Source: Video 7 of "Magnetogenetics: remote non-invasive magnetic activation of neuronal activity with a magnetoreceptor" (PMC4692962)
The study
The authors express a pigeon iron-sulfur cluster assembly protein, Isca1 (which they call MAR), in cultured cells, neurons and Caenorhabditis elegans, and test whether applying an external magnetic field has any effect on them.

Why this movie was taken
It belongs to the worm behaviour tests. The animal should be a transgenic zdEx22 worm carrying MAR under the mec-4 promoter, which limits expression to six mechanosensory (gentle touch) neurons. The strain also carries GFP and mCherry markers, but the movie is bright field in greyscale, so no fluorescence and no individual neurons are seen. Single panel: one worm on an agar plate; worms were kept on NGM agar with E. coli OP50. An external magnetic field is applied during the test; the moment of onset, frame interval and scale are not stated for this file. No wild-type control is described for this movie.

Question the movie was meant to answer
Does the worm's posture or movement change during the recording, and if so when and how?

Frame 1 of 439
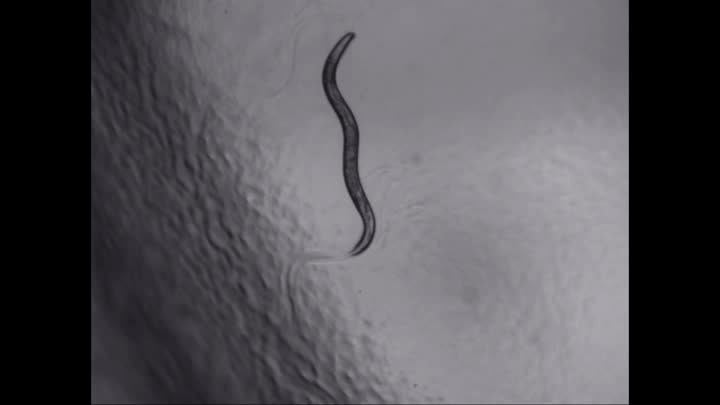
This is a single *C. elegans* lying on its side on agar, where it crawls by passing dorsoventral bends along its body. Motor neurons excite body-wall muscle on one side while inhibiting the opposite side, and the pressurised, elastic cuticle turns those contractions into smooth curves that push against the agar. Command interneurons select forward or backward travel. Six gentle-touch neurons feed into them: in other work, anterior touch (ALM, AVM) triggers reversal and posterior touch (PLM) speeds forward movement. The mec-4 promoter should confine MAR to these six cells, so if a magnetic field could activate them, one would expect reversals, accelerations or a mixture of the two, since front and rear cells would be driven together. Muscle should be affected only indirectly, through this circuit.

At the start the worm holds a shallow S-shaped wave with alternating bends along its full length, the normal crawling posture, with no coiling or local contraction. The blunter end is probably the head; the opposite end tapers finely, as a tail does, and meets a faint groove in the agar, which suggests recent forward travel away from the rough-textured area, possibly bacterial lawn. One frame cannot show speed or direction, nor whether the field is already on.

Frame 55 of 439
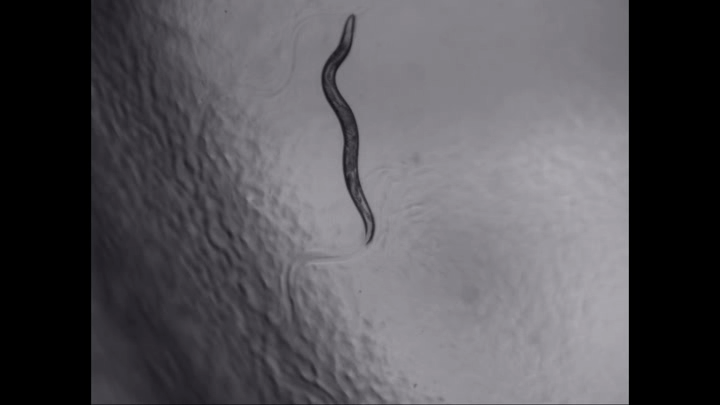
The worm backs up very slightly, pauses, then switches to forward crawling. At first both ends slip a short distance tailward along the existing track. Then the blunt end flexes to one side and swings to the other, laying down a new bend as it advances, while the tail draws out of the groove. This supports the earlier identification of the blunt end as the head.

The mid-body bends stay almost fixed on the agar as the body threads through them, so relative to the worm each bend travels from head to tail. B-type motor neurons, which drive forward movement, are probably passing each bend back to the next segment, partly by sensing the bend ahead, while the agar groove resists sideways slip. The net advance is under a tenth of a body length.

The switch probably reflects command drive moving from AVA to AVB and PVC. Worms do this spontaneously, and without a marked field onset it cannot be attributed to MAR.

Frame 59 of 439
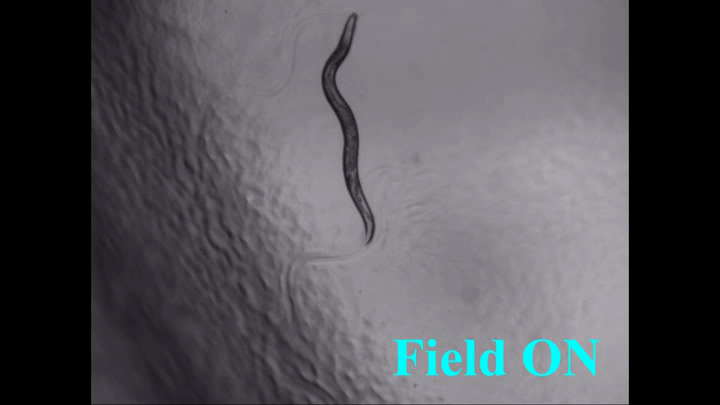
The worm is essentially holding its posture as the field is marked on. The label appears between frames 57 and 59, and over this interval the mid-body bends and tail stay in place. The head tip shifts at most slightly forward and to one side, probably continuing the exploratory head swing already under way. No reversal, acceleration, coiling or whole-body contraction accompanies the onset.

This revises the earlier uncertainty: taking the label as the true onset, the small backing movement and the switch to forward crawling came before the field, so they are spontaneous baseline behaviour.

The lack of an immediate change does not yet argue against touch-neuron activation. Such a signal would have to depolarise the touch cells, pass through the command interneurons and motor neurons, and build muscle force. At most two frames have passed since onset, and their real duration is unknown. Because this worm already switches direction by itself, a single later reversal would be weak evidence for an effect of MAR.

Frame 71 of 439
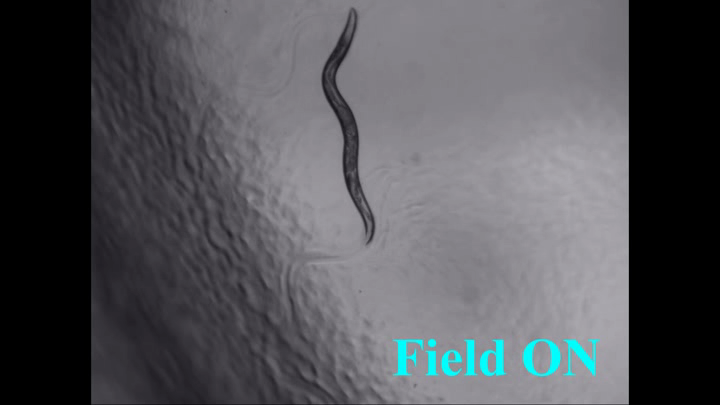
The worm keeps its posture under the field, apart from a small forward extension of the head. The head tip advances by roughly 2% of body length, while the mid-body bends and tail stay at the same points on the agar. The body as a whole is therefore not crawling, and no bend travels along it. Probably the head and neck muscles are relaxing or straightening slightly, letting the pressurised body extend, as in ordinary exploratory head movement. Head motor neurons can drive such movements without the travelling wave that would move the trunk.

There is no reversal, no burst of forward crawling and no whole-body shortening. The near-standstill could reflect a spontaneous pause with neither command pathway dominant, or opposing drive from front and rear touch neurons, but stillness alone cannot separate these. Because the slowdown already spanned the field onset, it is weak evidence for MAR-dependent activation. Any effect at this point is either absent, delayed or too weak to change locomotion visibly.

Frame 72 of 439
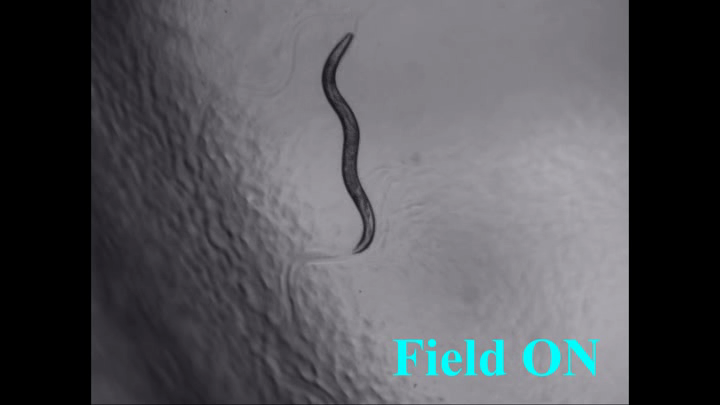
The worm now reverses, its first clear backward movement since the field was marked on. The head withdraws by roughly a tenth of body length and the tail re-enters its old groove, while the main bends stay nearly fixed on the agar. The body is therefore threading backward along its own track, with bends passing from tail to head relative to the animal. This is not simple shortening, since body length barely changes.

Command drive has probably shifted to AVA, with A-type motor neurons moving the wave headward. In other work, ALM and AVM touch neurons trigger this switch, so MAR-dependent activation of them would fit. A spontaneous reversal, or vibration from the magnet, would also fit. The movement exceeds the slight pre-field backing and follows onset by about 13 to 15 frames, leaving a delayed response possible. So large a shift in one frame, after near-stillness, could mean skipped frames, so its speed is uncertain.

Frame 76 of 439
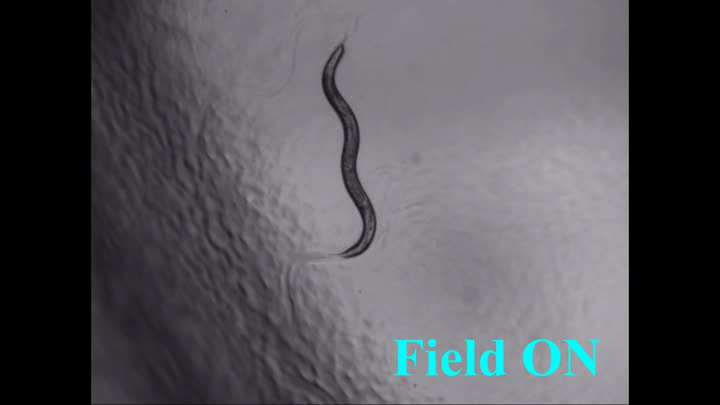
The worm continues its reversal, so command drive has probably stayed with AVA and the A-type motor neurons. The head withdraws by about another 5% of body length, leaving a faint trace on the agar ahead of it, while the tail slides a similar distance back into its groove and bends more sharply to follow it. The trunk bends stay nearly fixed on the agar, so the body is still backing through its own path without shortening.

The head makes no obvious side-to-side swing. In other work, tyramine from RIM suppresses head swings during touch-evoked reversals, but this interval is too short to test that here.

Movement occurs in the two middle frame steps, with almost none in the first and last. The recording holds many frames over unchanged in a regular rhythm, so these stops are probably repeated frames, not pauses by the worm, and its speed cannot be read from single steps. Persistence makes the reversal more convincing, but anterior touch-cell activation, magnet vibration and spontaneous switching all remain possible.

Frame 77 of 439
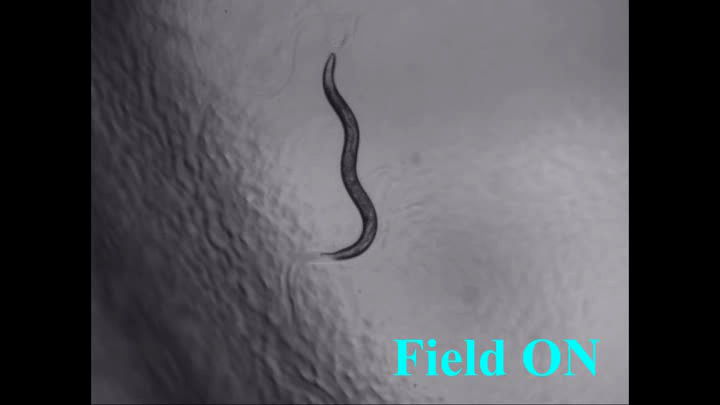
The worm keeps reversing, and the backing drive now reaches the whole body together: the head withdraws and the tail advances by a matching 6% or so of body length, bringing the total retreat to roughly a fifth of the body. The head retraces its own path, leaving its mark on the agar ahead, and its curve flattens as the neck bend comes to lie nearer the tip. The tail straightens out behind the deep posterior bend, close to its old groove. Tail muscles are probably leading, with A-type motor neurons relaying each bend headward.

This step is larger than the head's withdrawal over the previous four combined, but it follows a nearly repeated frame. Averaged from frame 72 the trunk backs by about 2% of body length per frame, so uneven frame timing explains the jump better than a burst of muscle drive.

Sustained backing without head swings resembles an anterior-touch escape, but spontaneous reversals can look similar, so the trigger remains unresolved.

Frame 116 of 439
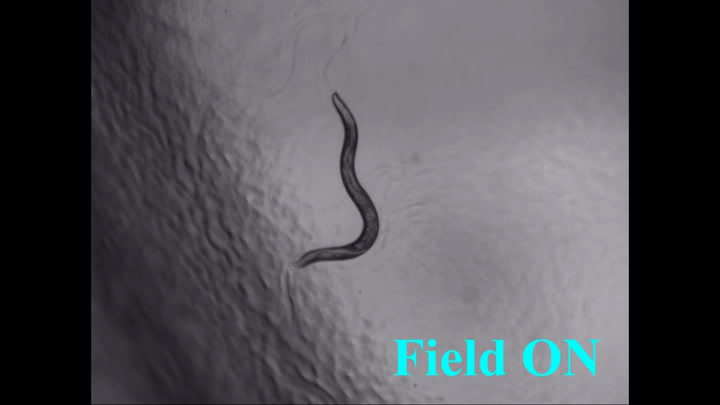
The worm keeps backing up but at a falling rate, so reversal drive through AVA and the A-type motor neurons probably persists in weaker form. About half of the head's further retreat, roughly 15% of body length, comes within the first six frames. By about frame 88 the whole body has come to a near-standstill, which lasts until slower, stepwise withdrawal resumes around frame 101. Total retreat since the reversal began is now roughly a third of the body.

The tail turns along an older groove at the edge of the rough area, while the deep posterior bend sharpens in front of it. This fits tail muscles setting the path for the segments ahead. The head has left a thin sinuous trace and makes no large swing or turn.

A fast start followed by slowing could reflect decaying touch-cell input even though the field stays on, but a spontaneous reversal winding down or resistance from the agar would look the same. No forward escape appears, so there is no sign that PLM activation dominates.

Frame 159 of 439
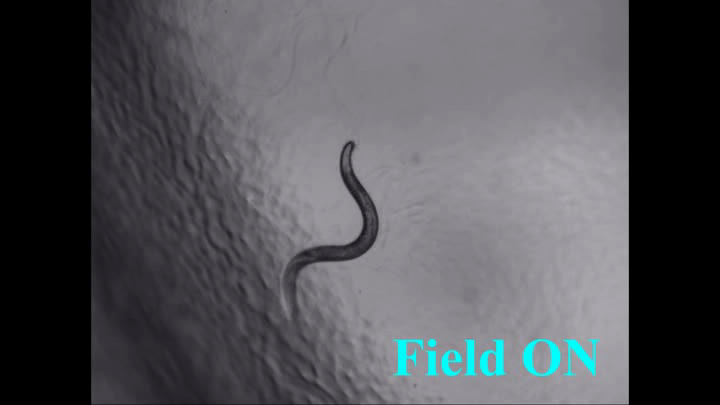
The worm keeps reversing, but in bouts, so AVA and A-type drive probably fluctuates rather than steadily fading as I suggested last time. It backs up slowly until about frame 137. It then nearly stops for some fifteen frames, while the head extends slightly and withdraws again with the tail in place. In the last seven frames it covers about as much ground as in the whole first bout, bringing the total retreat to roughly half the body.

The tail follows the old groove along the rough area. The deep bend stays fixed on the agar as the body slides through it, so it now lies nearer mid-body, as expected for a wave travelling headward. The head's apparent sideways turn mostly comes from the tip retracing the neck's earlier curve, with a small hook at the end.

The brief head extension never becomes forward crawling, so reversal still dominates. The surge comes with the field continuously on, so it could reflect renewed touch-cell input or ordinary circuit fluctuation.

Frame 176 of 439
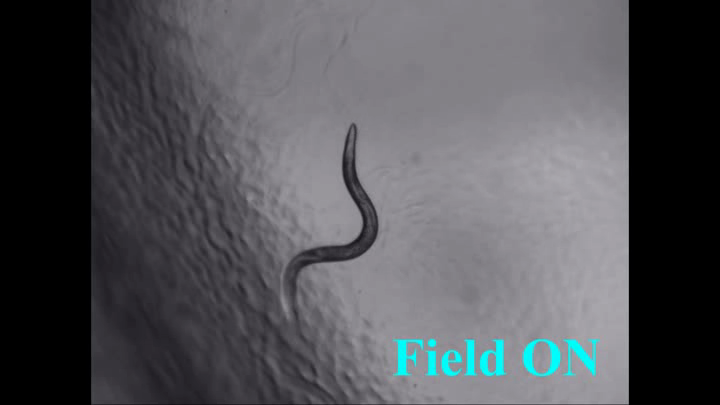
The worm stops reversing and slips briefly forward as its head unhooks, so command drive probably tips for a moment from AVA toward AVB. Until about frame 164 the head hooks more tightly to one side as the last slow backing dies out. It then unbends and reaches forward, its tip gaining about 8% of body length, while the trunk threads forward through its fixed bends by roughly 4%. Both have nearly stalled by about frame 173. About half of the head's advance is therefore true forward movement of the body, and the rest is unhooking and anterior extension.

The hook deepened while the trunk barely moved, so it is active head bending rather than mere retracing of the neck's path. Head motor neurons such as SMD and RMD probably drive it, as AVA drive falls and RIM's suppression of head swings lifts. The hook opens without becoming a deep omega turn. In other work such turns mostly follow touch-evoked reversals of four or more body bends, and short ones end in shallow head bends (PMC3614513); this retreat of half a body length is short by that standard.

Reversal drive has lapsed with the field still on, so a continuous field does not enforce continuous backing. Touch-cell adaptation or a spontaneous end to the reversal could explain this equally well.

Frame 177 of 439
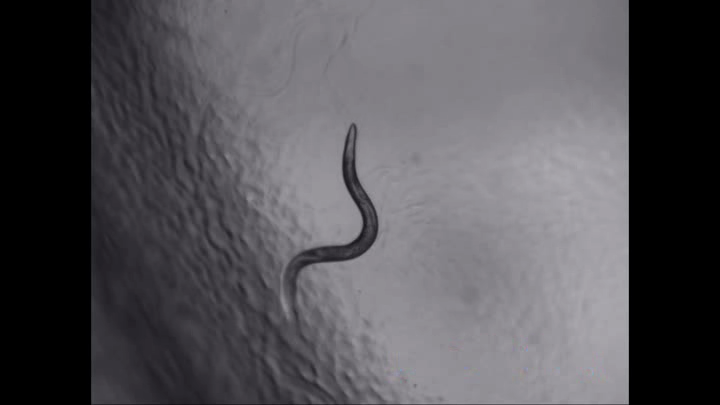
The worm holds its posture as the "Field ON" label disappears. Head, trunk bends and tail stay in the same places on the agar, so neither command pathway visibly engages at this moment. The loss of the label probably means the field has been switched off, although no "off" label confirms it and a single frame is too short to exclude a delayed response.

The order of events matters: backing had already given way to head unbending and a slight forward slip around frame 165, roughly a dozen frames before the label went. Field removal therefore cannot have ended the reversal. Adaptation of the touch cells, or a reversal that simply ran its course, would both allow it to stop under a maintained field.

From here the worm serves as its own post-field comparison. Renewed forward crawling would fit release from anterior touch-cell drive, but the worm also switched to forward crawling spontaneously before onset, so that alone would not implicate MAR.

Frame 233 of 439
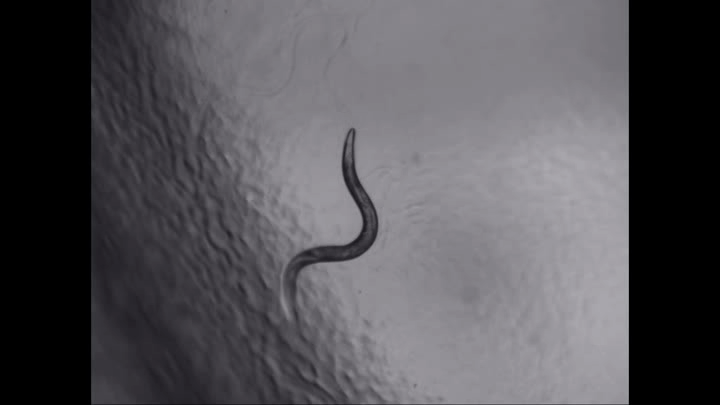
The worm stays paused after the field label disappears, with neither command pathway driving sustained locomotion. Its trunk is motionless for most of the 56 frames, apart from one small backward slip of about 1 to 2% of body length around frames 213 to 215. The head draws back by a similar amount at the same moment, so this is a weak slip of the whole body more than head-muscle shortening. Just afterward the head tip flicks briefly to one side and returns, a small foraging-like movement probably driven by head motor neurons such as RMD.

The forward rebound expected if field removal had released the worm from anterior touch-cell drive does not appear. Because the pause began while the label was still on, and a similar pause spanned field onset, stillness does not track the field. A spontaneous pause, or lingering fatigue or inhibition after the long reversal, would explain it without MAR.

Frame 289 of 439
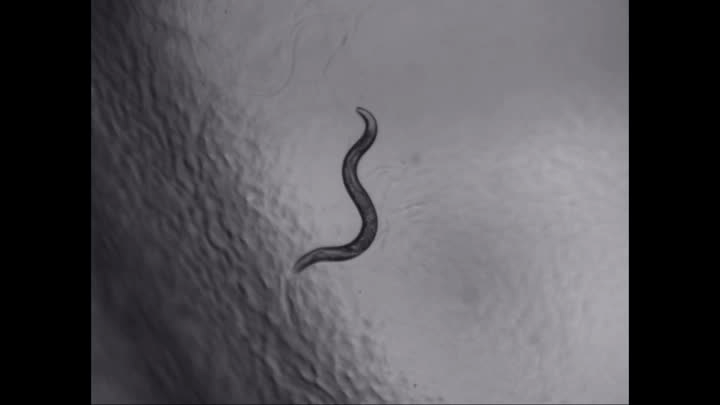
The worm breaks its post-field pause and crawls forward, so command drive has probably moved to AVB and PVC, engaging the B-type motor neurons. First it slips back by about 4 to 5% of body length and hooks its head. Around frame 244 it turns forward: the hooked head swings out to one side while the trunk threads forward behind it, covering about a tenth of body length by frame 262. It then nearly stalls, with a slight backward slip, until about 275, before a second forward bout to 289. The tail pulls out of its groove, leaving it empty, for a net advance of roughly 15% of body length.

The head bends first one way and then the other, creating a new anterior bend while older bends stay fixed on the agar. It also leaves its earlier trace, so head motor neurons are setting a new path rather than retracing the old one. Head swing and body advance start together here, as expected if head bending launches the forward wave.

Forward travel begins nearly 70 frames after the label vanished, and only after a small backward slip with no field marked. Such a delay makes direct release by field removal unconvincing; spontaneous recovery fits equally well, given the forward switch before onset.

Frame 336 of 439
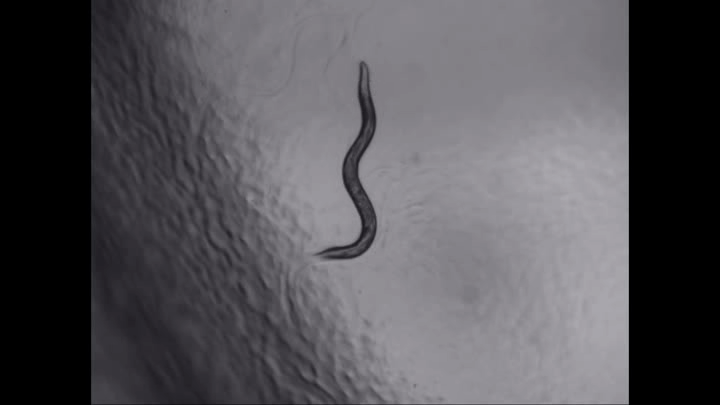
The worm keeps travelling forward, but in a short bout, so drive through AVB and the B-type motor neurons probably fluctuates rather than settling into steady crawling. Until about frame 305 the head mostly unhooks and extends while the tail hardly moves, so head and neck muscles account for most of the change. The body then threads forward through its fixed trunk bends until about frame 320, drawing the tail away from the rough area for a net advance of roughly 10% of body length. After that the trunk nearly stalls, and the head extends slightly, then stops.

The head tip makes only small side-to-side flexes, and the neck stays nearly straight instead of forming a deep new bend. Weak head bending would give the B-type neurons behind it little curvature to pass on, which may be why progress falters.

Forward movement with no field label is therefore as intermittent as the reversal was. That makes the surge around frames 152 to 159 weaker evidence for renewed touch-cell input.

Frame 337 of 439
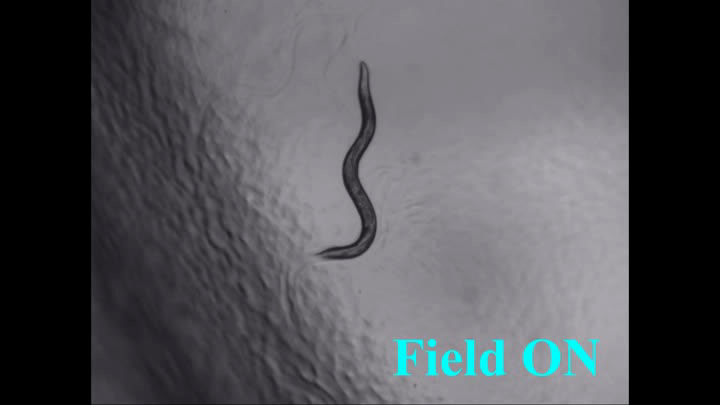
The worm holds still as the "Field ON" label returns, so neither command pathway visibly engages at this second onset. Head, trunk bends and tail keep the same places on the agar, but one frame is too short for touch-cell input to pass through the circuit to muscle. The label's return supports the earlier reading that its disappearance marked field removal.

This gives a within-animal repeat from a similar state, since the worm had nearly stalled before both onsets, this time after a forward bout. If MAR activates the anterior touch cells, another sustained reversal should follow, perhaps again about 13 to 15 frames after onset. A matching delay would make chance less likely, but would not exclude magnet vibration or another field-linked cue without a control worm. A weaker or absent reversal could reflect habituation, known for repeated touch in *C. elegans*, or mean that the first was spontaneous.

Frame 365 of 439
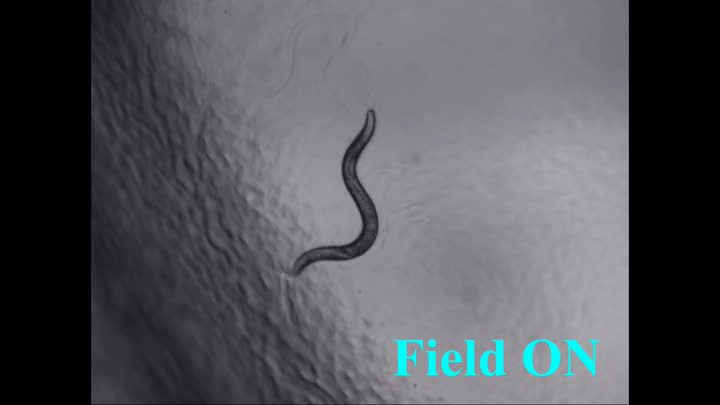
The worm reverses again under the second field period, so command drive has probably swung back to AVA and the A-type motor neurons. It holds still until at least frame 346, then backs up by 351, some 9 to 14 frames after the label returned. The body next nearly pauses around frames 356 to 360, when the head bends aside and straightens without trunk movement. A second backward step by 365 brings the head's retreat to roughly 20% of body length. The trunk bends stay fixed on the agar and the tail slides back along the rough edge, so this is backward threading, although the partly obscured tail tip makes any slight shortening hard to judge.

The delay resembles the first, making coincidence less likely and fitting anterior touch-cell activation. Magnet vibration, heating or another field-linked cue could give the same timing. The head movement during the pause suggests that head-swing suppression, if present, is incomplete.

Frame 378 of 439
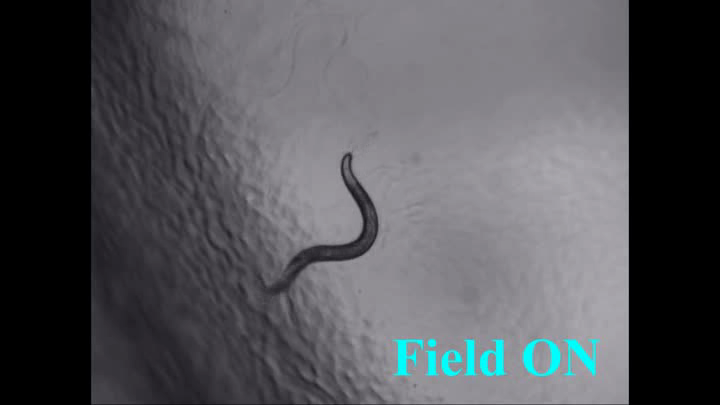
The worm resumes its second reversal after another pause, so AVA and A-type drive is again coming in bouts. Until about frame 369 the head swings to one side while trunk and tail hold still, probably driven by head motor neurons such as RMD and SMD. Backward threading then starts and is clearest until 376, slowing by 378. The head withdraws by roughly another 20% of body length, bringing its retreat in this field period to about two fifths of the body. Its return from the swing mostly retraces the neck's curve.

The tail does not follow the old groove this time: it crosses the groove's upper end and turns into the rough area, forming a new bend. Posterior muscle is therefore steering actively, as expected if A-type motor neurons start each backward wave near the tail.

Once again the head swings during a pause, not during clear backing, so suppression may come and go with reversal drive. A sustained repeat strengthens the link to the field, but not specifically to MAR.

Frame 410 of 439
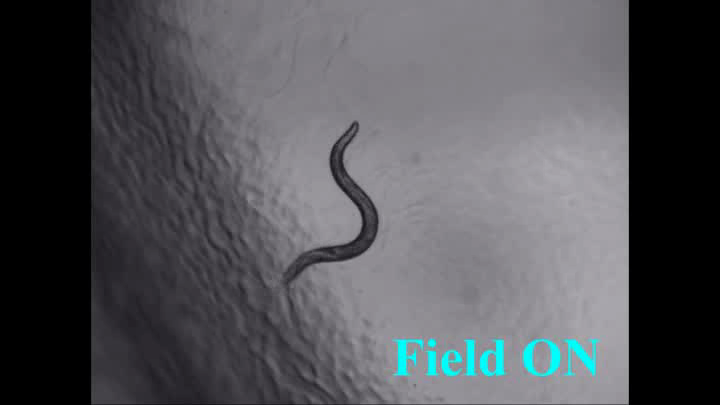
The worm ends its second reversal and switches to forward crawling with the field still marked on, so command drive has probably moved from AVA to AVB and PVC, with one hesitation. It backs up slightly until about frame 384, then threads forward by roughly 6% of body length to about 397. During this first advance the head bends to one side, reaching its extreme around frames 389 to 394. A small backward slip of about 2% interrupts it near frame 400. The head then swings back and crosses to the other side, making a new neck bend, and from about frame 404 the body advances by roughly another 15% as the tail pulls partly out of the rough area.

The head swing before the main advance resembles the spontaneous forward switch before the field, so head motor neurons and B-type neurons are probably restarting the ordinary forward wave. The brief slip back suggests that forward and backward command drive still compete before forward drive wins.

This reversal lasted about 40 frames, against roughly 90 for the first. Touch-cell adaptation or habituation could explain that, as could chance. Late PLM drive is possible, but nothing here distinguishes it from spontaneous recovery. A maintained field clearly does not prevent forward crawling.

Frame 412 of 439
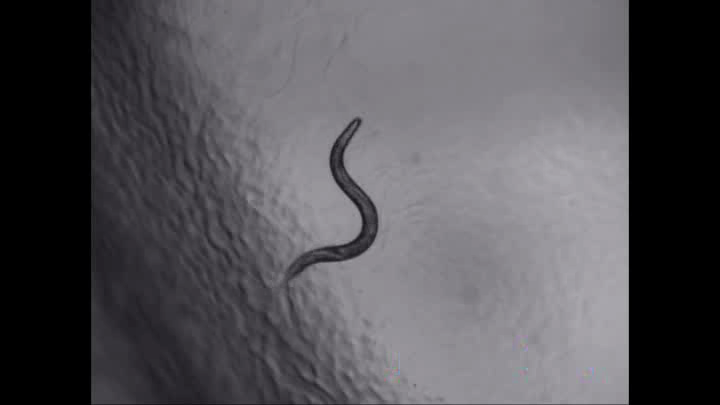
The worm simply carries on crawling forward as the "Field ON" label disappears for the second time, so drive through AVB and the B-type motor neurons probably continues unchanged. The head advances by about 2% of body length along the line of its new neck bend. The tail draws a similar distance out of the rough area, leaving a small empty impression, and the trunk bends stay fixed on the agar. This is ordinary threading, with no pause, reversal or surge at the label change.

The worm had already stopped backing and started forward before the label went, as reversal also ended before the first removal. Neither reversal was therefore ended by switching the field off, which fits adaptation of the touch cells or reversals that run their own course. If forward crawling now continues, it cannot be read as release from the field; two frames are too few to show a delayed effect.

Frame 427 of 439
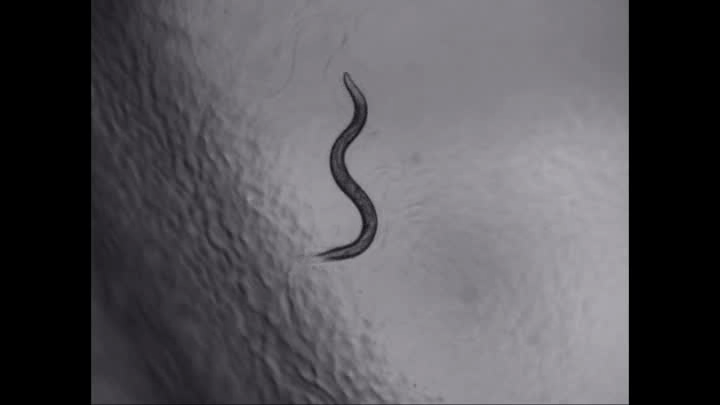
The worm keeps crawling forward after the field label has gone, and its head now adds a full new bend, so AVB and the B-type motor neurons are probably driving a properly propagating wave. The body first threads forward by about 5% of body length to frame 416, while the head tip flexes to one side and straightens again. It pauses until about frame 420. The head then bends to the same side, this time more deeply, and the body threads in behind it by roughly another 12%. By frame 427 that curve lies at the neck and the tip is unbending forward. Older bends stay fixed on the agar and the tail leaves the rough area, for a net advance of roughly 15 to 20% of body length.

This contrasts with the stalled bout around frames 320 to 336, when head bending was weak. It supports, without proving, the idea that head curvature feeds the B-type neurons behind it. No reversal or sudden surge follows field removal, and because forward travel began beforehand, its continuation says little about MAR.

